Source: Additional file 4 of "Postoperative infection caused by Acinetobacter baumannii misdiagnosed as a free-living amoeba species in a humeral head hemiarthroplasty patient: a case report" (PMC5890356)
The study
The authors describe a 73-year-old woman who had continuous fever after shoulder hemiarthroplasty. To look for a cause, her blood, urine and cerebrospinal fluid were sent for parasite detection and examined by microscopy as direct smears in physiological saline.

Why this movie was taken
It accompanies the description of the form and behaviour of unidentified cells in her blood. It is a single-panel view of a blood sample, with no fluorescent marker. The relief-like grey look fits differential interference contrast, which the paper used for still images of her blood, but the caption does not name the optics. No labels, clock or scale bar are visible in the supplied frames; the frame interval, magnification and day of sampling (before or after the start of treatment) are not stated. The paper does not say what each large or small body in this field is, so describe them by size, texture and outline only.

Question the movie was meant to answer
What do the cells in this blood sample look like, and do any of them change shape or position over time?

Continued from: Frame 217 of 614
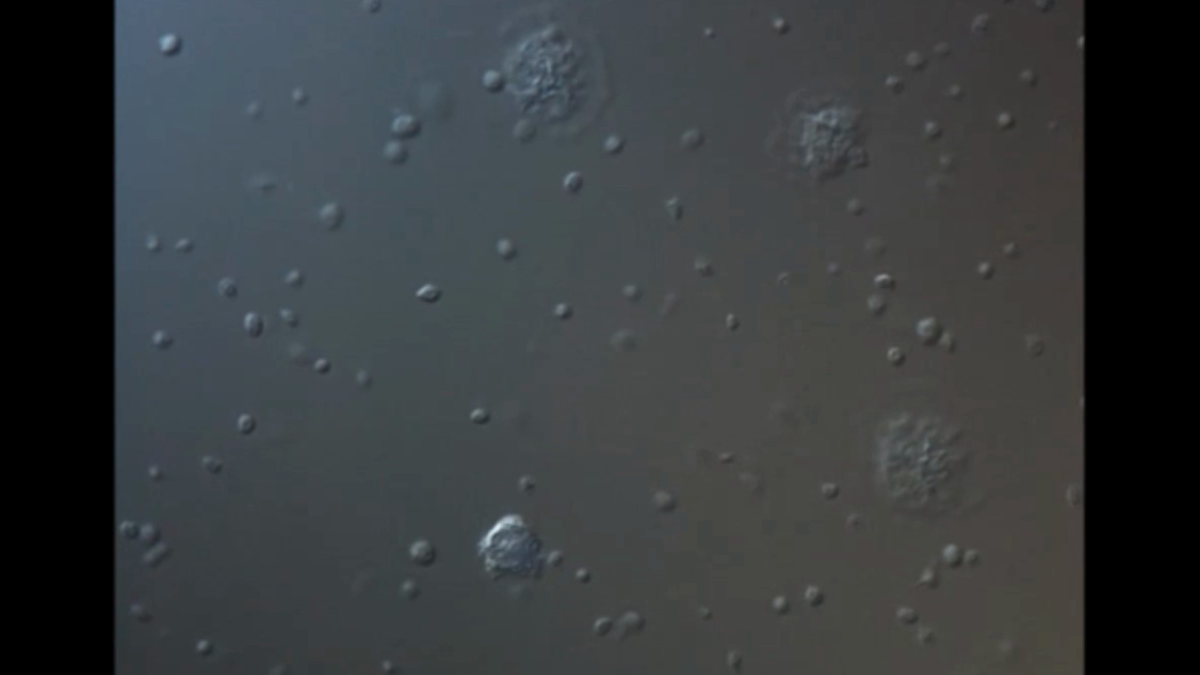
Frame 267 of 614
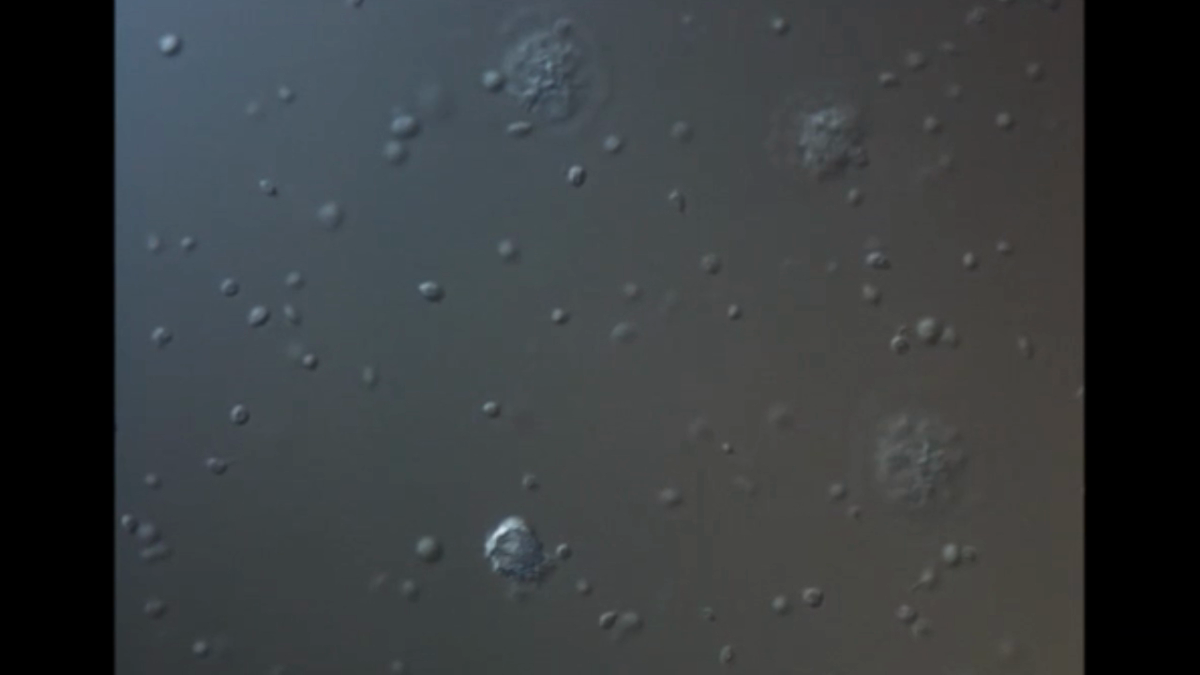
The compact cell is becoming narrower and more lopsided, either by drawing in one flank or by rolling. The ragged granular corner on the side where its cap slopes down smooths away, while the bright cap thickens and reaches further along that flank. The coarse granules end up toward the opposite lower side. The change is gradual and clearest late on. Contraction of an actin cortex, with granule-free cytoplasm gathering under the cap, could do this. A slow roll would also move cap and granules together, and a slight focus drift softens the broad bodies.

A faint fringe at the lower corner points toward the neighbouring small body, but it could be a thin protrusion or blurred material. That neighbour sharpens and moves slightly away, so contact or capture is not supported. The cell shifts no further than nearby drifting bodies, again not crawling.

A small body beside the uppermost broad body changes from a faint disc to a thin oval, as expected if a flattened body tips on edge. The broad bodies stay anchored and do not spread.

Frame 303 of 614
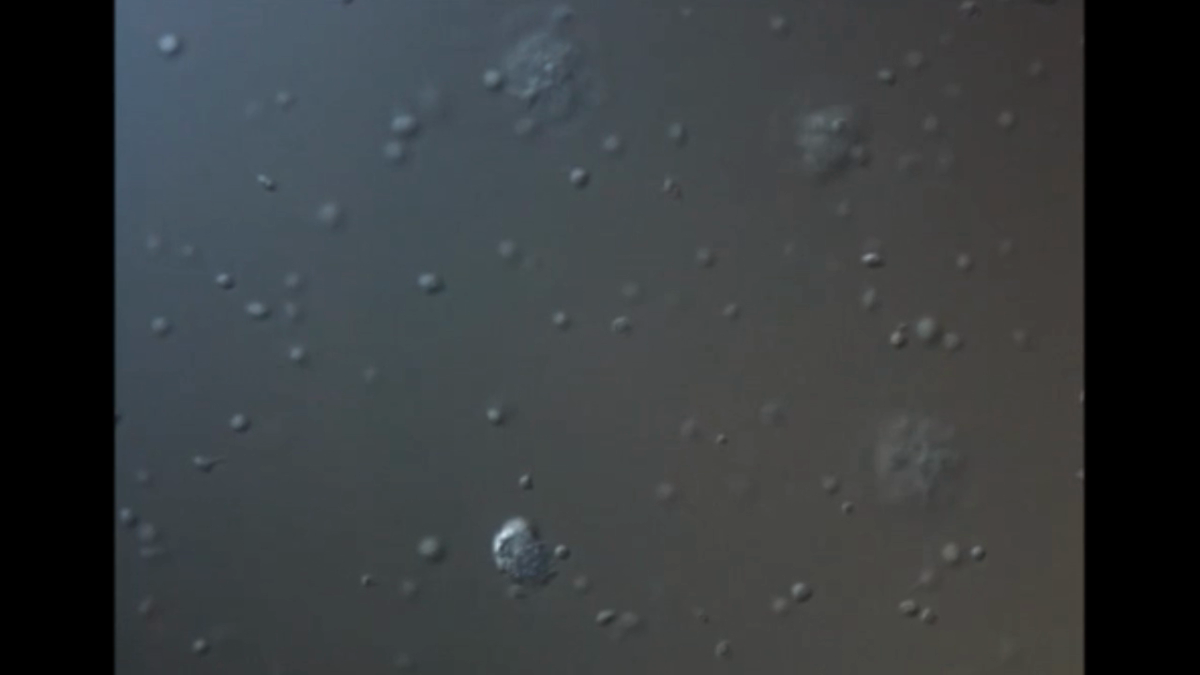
The compact cell is pushing its granule-rich side outward, or rolling so that more of it shows. Its coarse granular half swells into a broad lobe, leaving a notch beside the smooth bright cap, as the opposite flank moves inward. Much of the rounding precedes the late focus change that blurs the broad bodies. Cortical contraction at the capped side could squeeze granular cytoplasm toward the lobe, but a roll remains possible.

The cell moves about a tenth of its width toward the lobe, while the bodies flanking it barely move and the one above shifts the other way. My reading of its displacement as passive is therefore less secure, though drift is uneven across the field and this is not yet crawling. The lobe reaches the neighbouring small body, with no engulfment visible.

The oval beside the uppermost broad body becomes a faint disc again, supporting passive tipping. A small body with a thin tail drifts without a visible beat; the tail could be a drawn-out membrane or attached strand.

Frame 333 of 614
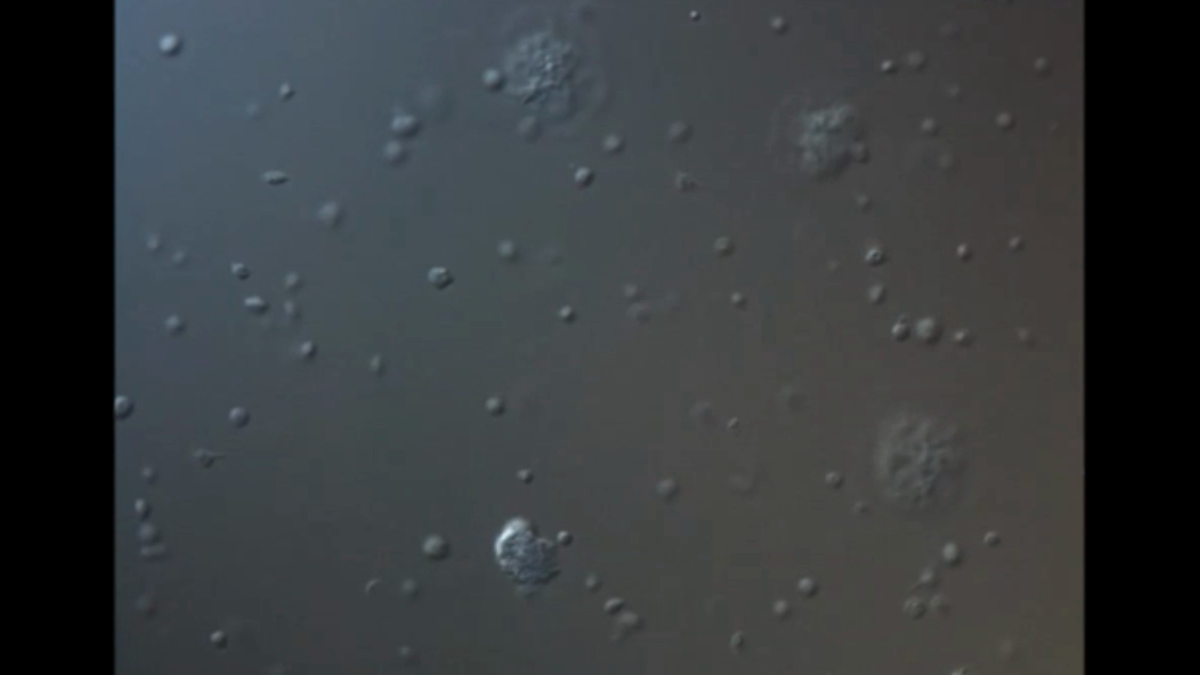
The compact cell is keeping its two-part form, a smooth bright cap and a coarse granular lobe, rather than rounding up again. The lobe fills out slightly beside the notch, so the step between them becomes clearer. Granular cytoplasm held off by a contracted, granule-poor cortex could look like this, but a slow roll fits too. Focus also shifts early, restoring granule detail and pale fringes to the broad bodies, so the lobe's crisper granules are not evidence of activity.

Suspended small bodies drift past together, and the one beside the lobe slides up toward the notch and remains outside, again without capture. The cell shifts only slightly and does not follow their upward component, which suggests that it is partly held by the glass. Resisting flow does not require crawling.

The tailed small body now barely moves and its tail shows no beat. Another changes from oval to round with a shaded centre, consistent with a dimpled disc tilting face-on. The broad bodies' fringes do not advance.

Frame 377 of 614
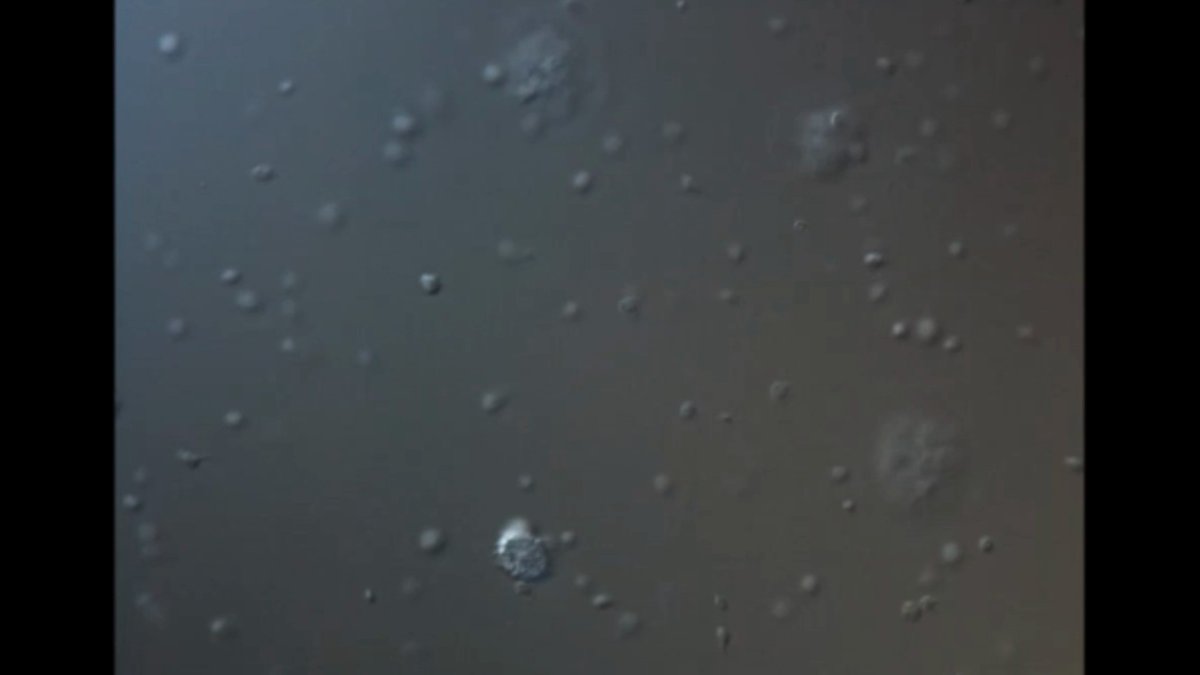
The compact cell is showing its two parts as separate domains: a smooth, bright cap above a rounder, narrower granular body. The broad lobe beside the notch loses its outward bulge, most clearly late, as the broad bodies and many small ones blur. Focus therefore accounts for part of the change. At this depth the granules stay crisp while the cap softens, so the cap probably sits at another height, as a fold or bleb-like dome of granule-poor cytoplasm would. Cortical contraction could also have rounded the lobe, and a roll could have hidden it. The cap's persistence through several focus levels favours a real structure, but does not show that it is advancing.

The cell stays nearly in place. Its neighbour beside the notch slips slightly outward, leaving faint material between them that could be a thin protrusion or debris. A small irregular body sharpens beneath the cell, its attachment unclear.

The tailed body still shows no beat. A bright point stands out within one broad body's centre as its other granules blur. A similar point stood at the same place when focus last left that body, so it is probably a tall granule or vacuole of its own rather than a small body newly arrived.

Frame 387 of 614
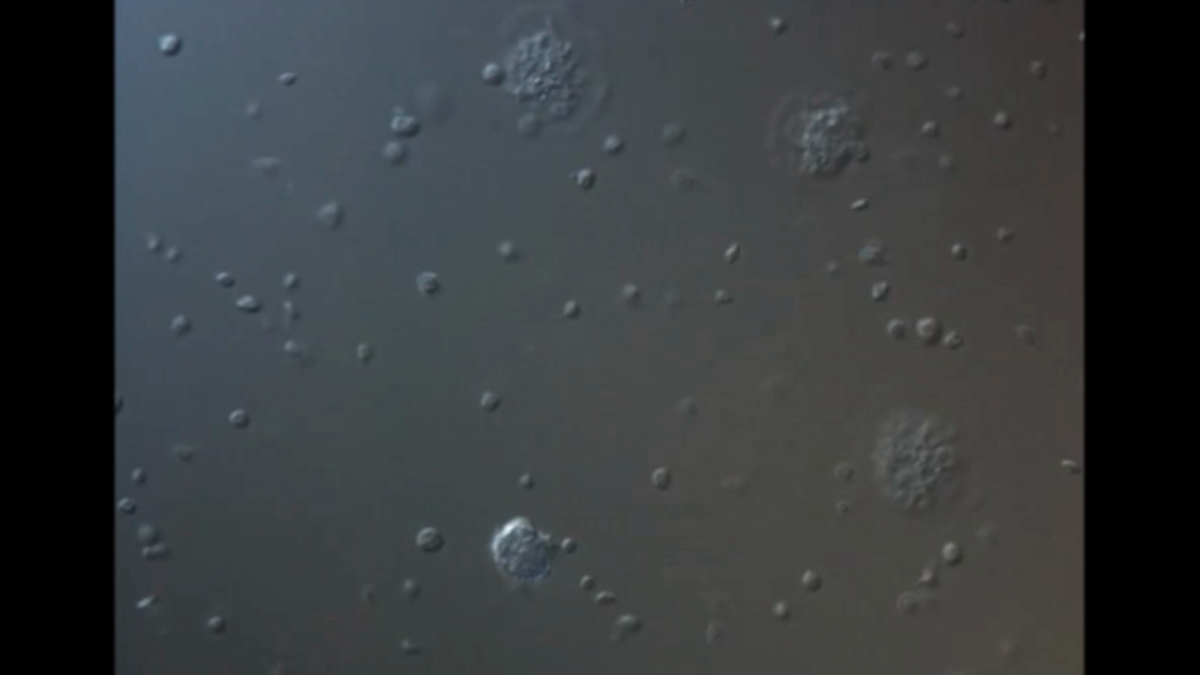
The compact cell is probably holding its form while focus passes to another level. Its narrow granular body widens and rejoins the bright cap in one rounded outline within a few frames, just as the broad bodies regain their granules and pale fringes. My earlier suggestion that cortical contraction had narrowed the lobe now looks unlikely. The cap sharpens toward the broad bodies' level while the lower margin and the irregular body beneath blur, which supports a cap and granular side at different heights, as in a tilted cell or one with a surface fold.

A short pale point stays on the cell's shoulder while the neighbouring small body shifts slightly down past it. That favours a small protrusion or adherent strand over part of that neighbour, but it does not lengthen. The cell barely relocates.

One broad body, the one beside the top body, has remodelled its edge since it was last this sharp. Its pale margin used to have separate lobes with gaps between them, and now runs as one smooth arc with a clear band between it and the granules. The gaps have filled outward while the old lobe tips stay where they were. Matched sharpness makes focus a poor explanation, so thin cytoplasm has probably flowed or ruffled into the gaps, though swelling of a dying cell could smooth an edge too. The bright point in its centre stays put among the sharpening granules, as expected of the body's own material.

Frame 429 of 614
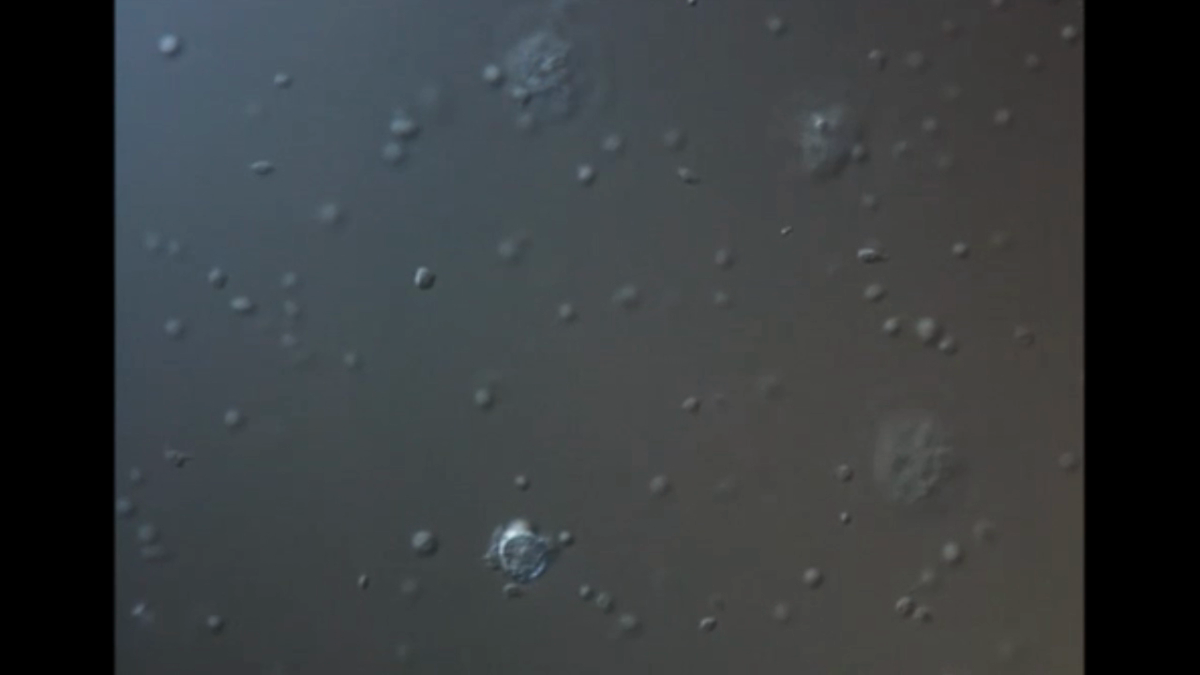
The compact cell now shows a rounded, coarse-granular body set inside a thinner, ragged margin, which may be a ruffled or spread fringe of granule-poor cytoplasm. The cell first softens, then the granular border and bright cap sharpen, and short irregular points emerge along the flank below the cap. Focus leaves the broad bodies over the same period, so much of this is existing structure coming into view, and the two-part form seen earlier at a similar level returns. The ragged flank was not evident then, however, so actin-driven protrusion or surface blebbing during this interval is possible. Adherent material is another candidate; the points do not visibly lengthen into a pseudopod.

The cell stays nearly in place as small bodies drift slightly past, which favours partial attachment. The body beneath it sharpens as a separate object, and the one at its shoulder remains outside.

The remodelled broad body keeps its smooth arc as long as its edge stays in focus. As its granules blur, a different bright point stands out in its centre, about one small-body width from the earlier one. Neither point behaves like a captured small body; refractile granules at different heights in one granular centre are enough to explain both.

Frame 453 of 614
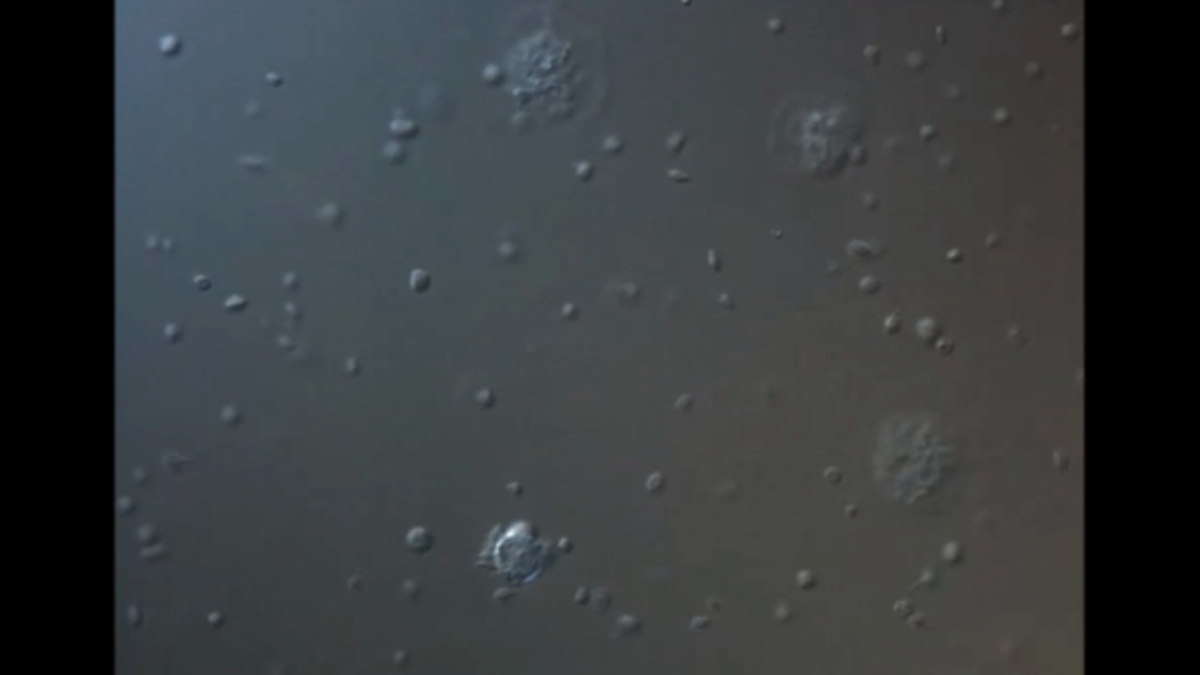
The compact cell is showing a distinct, ragged fringe along the flank below its bright cap, the best candidate so far for active membrane. Early in the interval, before the broad bodies sharpen much, the short points seen there become clearer, and the fringe ends up reaching slightly further from the granular body as several blunt fingers. Actin-filled folds or small protrusions pushed out by a granule-poor cortex could do this; blebs, adherent debris or a slow roll remain possible. A late focus shift adds contrast, but the fringe survives it, which favours a real structure. The gain is small, and no leading pseudopod forms.

The cell shifts no further than nearby suspended bodies and in the same direction, so crawling is still unsupported. The body beneath it slides along and turns oval without being captured.

Some small bodies now show dimpled centres, and one tips to a thin profile, as passive discs would. The broad bodies regain granules and pale fringes with focus, without spreading.

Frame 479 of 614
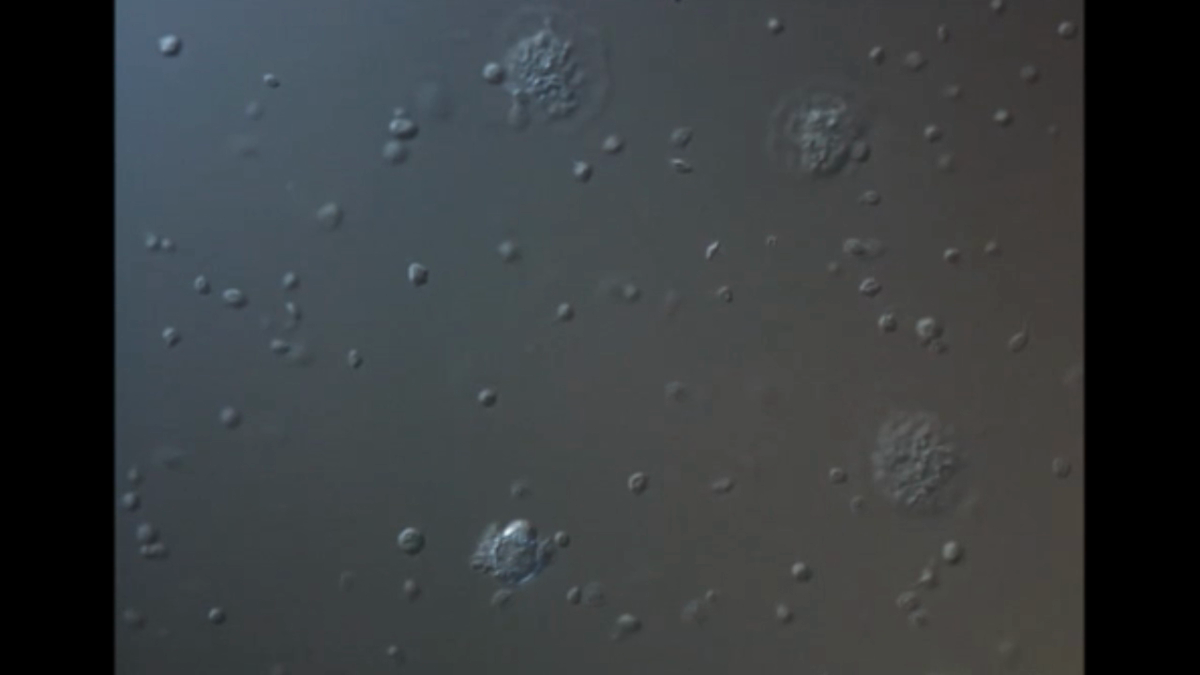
The compact cell is now probably spreading thin, granule-poor membrane on both flanks. The ragged fringe below the cap gradually reaches further out, by about a tenth of the cell's width, and fills with blunt folds, while a pale flap on the opposite flank becomes clearer beside the small neighbour. Actin-driven ruffling could do this, as could blebbing of a stressed cell. Focus moves markedly toward the broad bodies' level in the first half of the interval, sharpening their granules and softening the compact cell's core border, so some of the early gain is optical. The fringe edge keeps moving out a little after focus has almost settled. When focus last reached a similar level, moreover, the cell had a rounded outline without this fringe, which favours a real shape change, although a roll could also expose it.

The core barely moves while several small bodies drift past it toward the fringed side, consistent with partial attachment rather than crawling. The neighbour remains a distinct body outside the flap, with no engulfment. The broad bodies' margins do not advance.

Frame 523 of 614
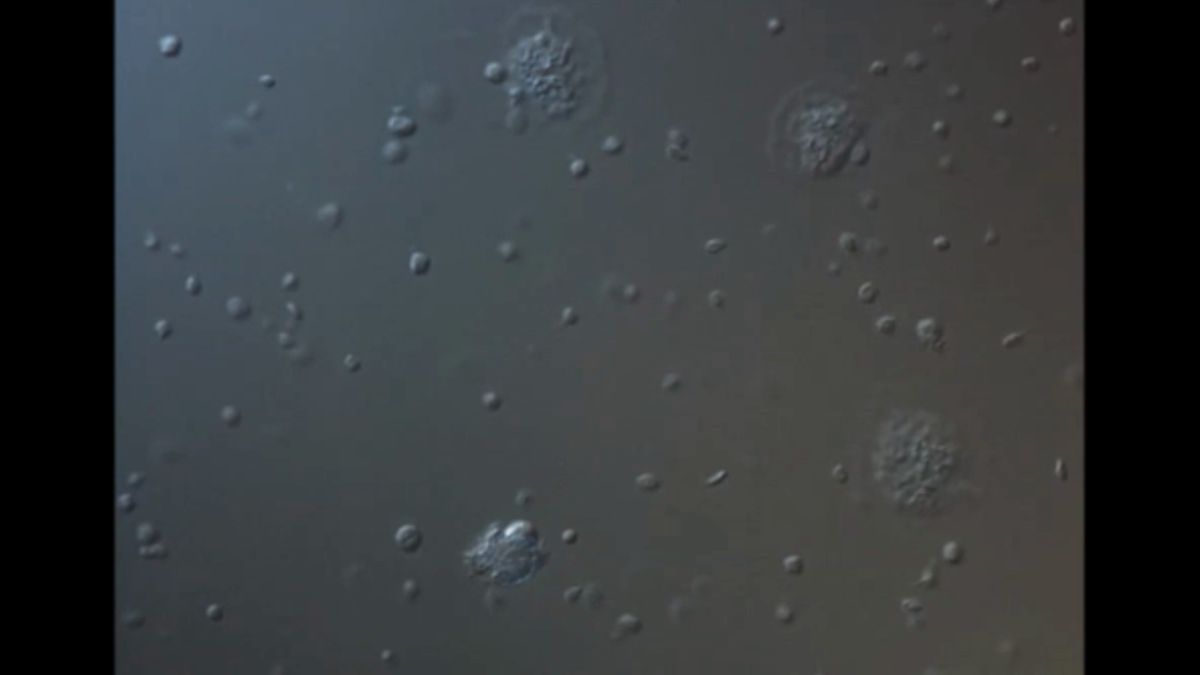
The compact cell is probably sending granular cytoplasm into the fringe below its cap, which changes from a set of separate blunt folds into a broad, coarse lobe continuous with the core. The lobe reaches further out by about a tenth of the cell's width, mostly in the first half of the interval, and a rounded shoulder rises beside the cap. Meanwhile the flap on the opposite flank shrinks to a short point. Actin-driven protrusion on one side with cortical contraction on the other could produce this asymmetry.

The cap hardly moves as the fringe fills, so a simple roll fits less well, and the broad bodies stay about equally sharp, so focus explains little of it. Blebbing in a stressed cell remains possible. The cell deforms without clearly relocating, so crawling is still not shown.

The small neighbour separates from the shrinking flap, which argues against capture. Other small bodies drift or tip passively.

The broad body with the smooth arc is extending that arc further round its edge, along a stretch where no margin could be made out before, while its sharpness holds steady. It probably pushes out or thickens thin cytoplasm there, so at least one broad body is not wholly inert, though swelling could look the same. Its granular centre stays put, and the other two show no clear spreading.

